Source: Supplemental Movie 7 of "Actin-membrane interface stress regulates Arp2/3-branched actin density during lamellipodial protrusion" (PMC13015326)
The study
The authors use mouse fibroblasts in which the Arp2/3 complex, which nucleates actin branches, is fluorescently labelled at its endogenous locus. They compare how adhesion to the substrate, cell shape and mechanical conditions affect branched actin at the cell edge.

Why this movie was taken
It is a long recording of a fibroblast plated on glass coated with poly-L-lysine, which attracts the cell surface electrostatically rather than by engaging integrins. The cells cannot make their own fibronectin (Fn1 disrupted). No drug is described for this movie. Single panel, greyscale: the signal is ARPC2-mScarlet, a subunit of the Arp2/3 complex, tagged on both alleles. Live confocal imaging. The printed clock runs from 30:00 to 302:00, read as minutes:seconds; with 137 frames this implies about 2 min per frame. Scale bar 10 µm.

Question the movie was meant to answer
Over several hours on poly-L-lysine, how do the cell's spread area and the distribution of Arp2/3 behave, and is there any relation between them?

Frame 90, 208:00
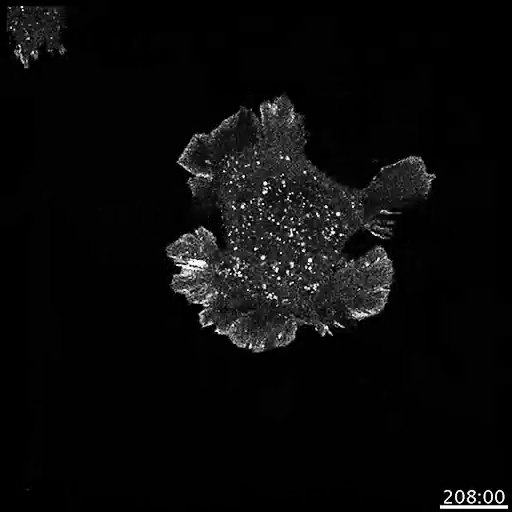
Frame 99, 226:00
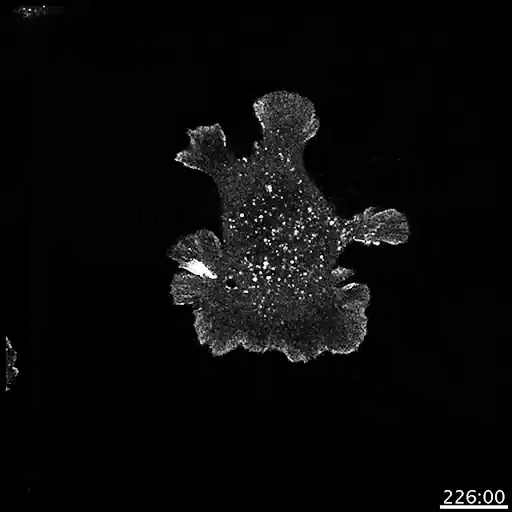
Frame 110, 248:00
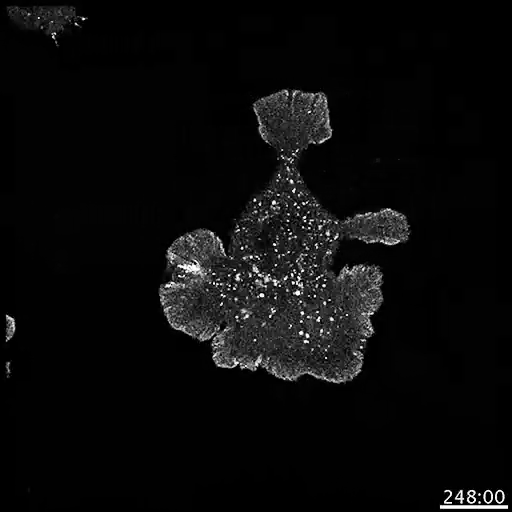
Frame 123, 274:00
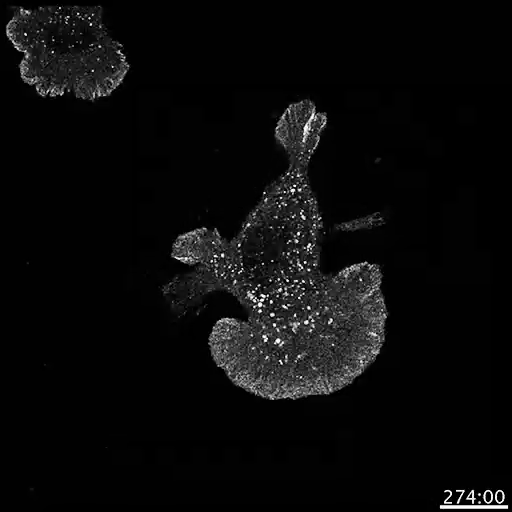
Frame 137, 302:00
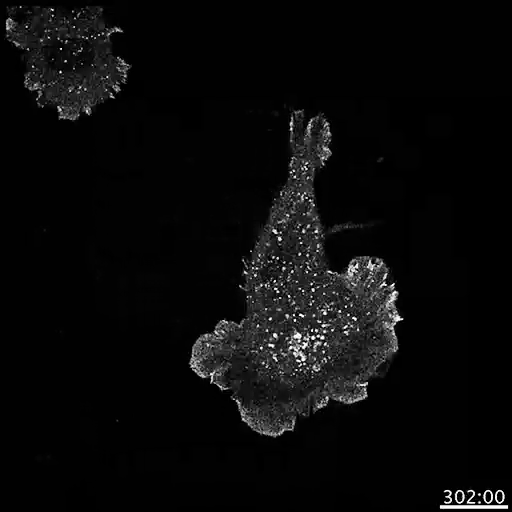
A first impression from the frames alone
The late, small cell briefly returns to a rim-and-belt edge when its area ticks up. Frames: after most lobes have become filled with diffuse Arp2/3, dark-centred lobes with brighter margins appear near 216 min, a thin bright lower rim with an Arp2/3-poor belt appears at 238, and a belt returns behind the front at 302. The notes place small area rises near 212-214, near 238 and possibly toward 302. Between these times the lobes are diffusely filled. Inference: the state linked to large area may be re-entered locally within minutes, so the slow inverse relation could arise from a fast switch linked to local stretch or tension. That would be more informative than two slow trends that happen to correlate.

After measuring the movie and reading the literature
Shrunken cell regrows sharp actin rims in pulses
In one fibroblast that had shrunk to about 60% of its largest area, a sharp Arp2/3 rim with a dim belt behind it came back for a few minutes at least twice, and it was clearest on stretches of edge that had just pushed outward.

Two tests that would settle the cause cannot be run: there is no tension probe and no volume marker in this cell. The test that could be run, whether local protrusion is enough, came out against that.

Late in the recording the fibroblast has shrunk and most lobes are filled with diffuse Arp2/3. The first reader noticed the edge sometimes looks "early" again. This is real but modest. Dim belts behind a brighter rim appear at 210-222, 234-240 and 298-302 min, without loss of focus. Whole-cell rim/trough rises to about 1.3 in the first two, against about 3 at full spread.

Two of the three episodes coincide with area rises of 5% and 7.5%, at 61% and 57% of maximum. Three of six objectively picked late area peaks have a clear contrast rise. One 4% area rise has no belt, and the last belt forms while area is flat or falling. The late area correlation is 0.19-0.28, borderline.

The firmer relation is local. Edge sectors that have just advanced have the sharpest rims, above a null in which displacements are shifted along the contour, in 41 of 57 late frames but not in the last episode. In a joint fit local protrusion dominates and slow area adds nothing measurable late. The local relation appears in four of four other measured movies, one cell each, very weakly in one.

But protrusion alone falls short. At matched displacement, protruding sectors read about 3.7 in the two pulses and 1.9 in other late frames. Their rims are similar; the belts behind them are dimmer (29 against 45). Static and retracting sectors are not sharper in pulses. The pulse frames were chosen after seeing them, so this is suggestive. It could reflect a shared signal or simply a thinner zone; paxillin in other cells argues mildly against thinness.

So the return is local to protruding edges, not a switch of the whole cell, and its cause is open. Published edge-window work already links Arp3 to protrusion onset beyond volume. The source paper says enrichment occurs only during maximum spreading and samples this cell at four times; its worked example is from the spreading phase. These pulses qualify that "only" in one cell. Raw long movies with a volume dye and a tension probe, analysed by sector, would decide.

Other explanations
1. Shared fast state (stretch, tension or signalling) during pulses. For: dimmer belts at matched displacement; several lobes together at 210-216 min; small area term. Against: static and retracting sectors in pulse frames are no sharper than elsewhere (1.54 against 1.68; 1.23 against 1.46); area rise at 244-256 min without belt; no tension readout. As the cause of the extra belt dimming, about 0.3; as a cell-wide switch of all edges, about 0.1.
2. Thinness or folds behind newly advanced edge. For: belt dimming without much rim gain is what a thinner zone would give; ruffle lines and lifting lobes; Arp2/3 and GFP-paxillin belt intensity co-vary in movies 9, 13, 14 (rho 0.59-0.82). Against: paxillin rim/belt does not rise with protrusion there (rho 0.04, -0.17, -0.36), but those are other cells and paxillin is an imperfect volume marker. Main cause of the belt dimming about 0.3, not excluded.
3. Focus, bleaching, segmentation. Against: checks. Under 0.05.
4. Slow area alone. Against: late slow-area coefficient indistinguishable from zero, although 0.179 in frames 21-80.

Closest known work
Nearest opened: PMC5923236 (HACKS). Same: in edge windows Arp3 rises at or about 50 s before protrusion onset, while diffuse dye is inversely related to protrusion. Differs: seconds scale, no belt contrast, no shrinking cell on poly-L-lysine. PMC13015326 (source, opened): same movie and slow area relation. Left as new: in one cell, two late pulses of sharper rim/belt at 57-61% of maximum area, with belts dimmer than matched protrusion predicts. Mueller 2017 and Gauthier 2011 are known only as cited by the source; not opened.

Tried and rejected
Whole-cell cross-correlation as proof of a switch: weak and dependent on band definition. My first reading, that ordinary protrusion pulses suffice: weakened by the displacement-matched test. Focus loss or bleaching. Rim fixed at 0.3-1.2 um: replaced by a peak measure, result held. Movie 9 first gave detrended r 0.82, inflated by focus-drop frames, removed. Third episode as area-linked: rejected. Searches found no closer match.

